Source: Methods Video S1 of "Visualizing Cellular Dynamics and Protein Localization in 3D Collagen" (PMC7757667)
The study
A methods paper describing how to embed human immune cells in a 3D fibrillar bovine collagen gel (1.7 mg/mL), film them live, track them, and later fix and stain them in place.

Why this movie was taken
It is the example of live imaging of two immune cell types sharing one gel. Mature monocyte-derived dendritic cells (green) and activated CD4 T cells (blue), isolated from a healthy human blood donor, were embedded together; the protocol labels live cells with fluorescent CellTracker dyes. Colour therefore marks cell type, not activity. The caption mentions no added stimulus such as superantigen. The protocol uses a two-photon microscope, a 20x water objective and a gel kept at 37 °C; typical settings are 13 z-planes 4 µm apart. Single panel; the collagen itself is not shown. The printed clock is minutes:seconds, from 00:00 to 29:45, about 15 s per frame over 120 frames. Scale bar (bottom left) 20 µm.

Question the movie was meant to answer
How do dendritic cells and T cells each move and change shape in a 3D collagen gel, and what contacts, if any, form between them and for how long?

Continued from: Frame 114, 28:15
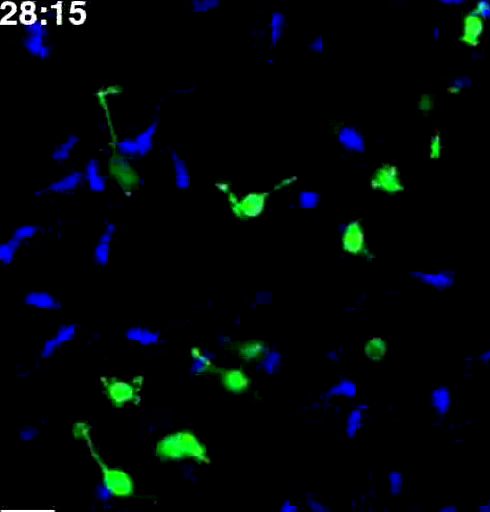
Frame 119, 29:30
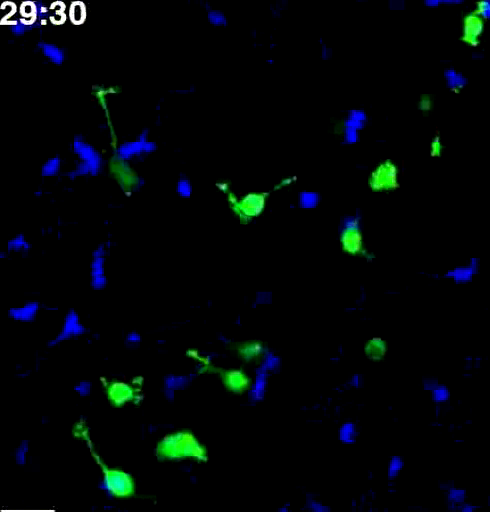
T cells are still forming and dropping contacts as the recording nears its end, so few stable pairs form. The T cell on the dendrite beside the dim dendritic cell slides off by 29:00 and ends about 12 µm away, after only about a minute of contact. At the dim cell's other edge, where a T cell has stayed for about ten minutes, the T-cell signal stretches to roughly 17 µm along the neighbouring cell's flank, probably probing a second partner before releasing the first. T-cell signal builds on top of the once-lobed dendritic cell right of the central one and spreads over the lower-left one, by crawling or overlap in depth.

Beside the faint long-dendrite cell, two T cells converge and merge in outline, while another shortens and compacts. The squeezing T cell below keeps going at about 6 µm/min with a beaded outline, consistent with threading pores.

Most dendritic bodies remain anchored; the star-shaped one smooths its edge and drifts 1–2 µm, and the central cell stays unoccupied despite a stationary T cell nearby. Together this mostly fits serial scanning without an obvious stop signal, although the long-held edge contact is an exception and the dyes cannot report antigen recognition.

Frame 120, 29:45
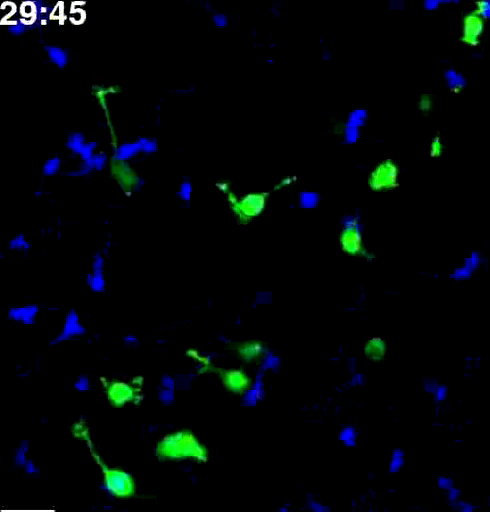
T cells are still changing shape and advancing in the last 15 seconds, while dendritic cells hardly shift and keep their dendrites extended. The squeezing T cell below the long-dendrite cell gathers its bulk into the leading end while its rear thins, shifting only 1–2 µm; the contents probably flow forward once the front has cleared a pore. Beside that dendritic cell, the merged T cells separate into lobes, one reaching toward its flank across a narrow remaining gap. Another T cell withdraws a side spike but stays against the dendrite's base.

At the dim dendritic cell, the stretched T-cell signal thins at its middle as its lower end slides about 2–3 µm along the neighbour. This could be late rear release or two cells parting.

The T cell on the once-lobed cell right of the central one remains, so its contact's duration is unknown. Overall, most T cells scan serially and some linger, while most dendritic cells offer fixed, reshaping surfaces; antigen recognition was not tested.

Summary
T cells search the collagen gel by crawling, while most dendritic cells hold position and extend dendrites that T cells can scan. Moving T cells typically cover 4–7 µm in a minute, with bursts above 10, elongating, narrowing and often releasing their rear last; a minority stay round and still. The central dendritic cell was the busiest site early. It received a new T cell by 10:00, lost three between about 12:45 and 14:15, and kept one that crawled around its body and off the left dendrite tip by 21:30. That cell then probably began a second scan on the long-dendrite cell at about 23:45. T cells crowded there by 25:15 and were dispersing by 26:15, and the central cell stayed unoccupied to the end.

Eight of the nine dendritic cells followed kept their bodies in place, mostly within about 2 µm. The exception, the star-shaped cell, drifted about 28 µm, near 1 µm/min, while cycling between lobes, spikes and a rounded form. Its lobed neighbour stayed in place but contracted to about half its starting outline.

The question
The movie answers motion and shape clearly, but contacts only partly. T cells are fast and change shape within a minute. Most dendritic cells stay in place and reshape their edges; one migrates slowly (00:00 to 29:45).

Contacts come in two kinds. Many are mobile and last about one to several minutes, as in lymph nodes, where most last 3–5 minutes (PMC3530030). Others are much longer. The T cell on the central dendritic cell stays at least 11 minutes and leaves crawling; it may have been there longer, because two T cells merged at the right dendrite from 10:45. T-cell signal creeps around the lower lobed cell from about 03:00 to 14:30, keeps to the dim lower cell's edge from 18:45 to the end, and stays on the upper-right cell from 19:00 to the end, possibly through more than one cell. An apparently immobile T cell sits on the long dendrite until about 27:45. Depth overlap, merging cells and contacts cut off by the end of the movie make these times uncertain. Antigen recognition cannot be judged from these dyes.

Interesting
1. One dendritic cell migrates while its neighbours stay put. It may adhere less or be more contractile. The displacement is clear, the cause unknown. Tracking many dendritic cells with an actin reporter, with and without myosin inhibition or a CCR7 ligand, would test this.

2. A round T cell near the central cell's right dendrite stays within 1 µm almost throughout, while neighbours crawl past. It could be unpolarised, trapped or dying. In other collagen work only 20–50% of T cells migrated spontaneously, and some stayed spherical (PMC2276041), so resting is plausible. A T cell that rested beside the round dendritic cell from 12:15 to 17:45 did polarise and leave, so stillness can be reversible. A viability dye, a polarity marker and collagen imaging would separate these; added chemokine would show whether the still cell can be mobilised.

3. The long-followed T cell slowed around the central body and notch (about 15:30–18:45), then sped up along the dendrite (20:15). Adhesion or confinement may brake scanning without arrest. My confidence is moderate, since depth is unresolved. Blocking LFA-1/ICAM-1, with full z-stacks and a calcium reporter, would test adhesion and signalling; adding superantigen would test whether T cells arrest in this gel.

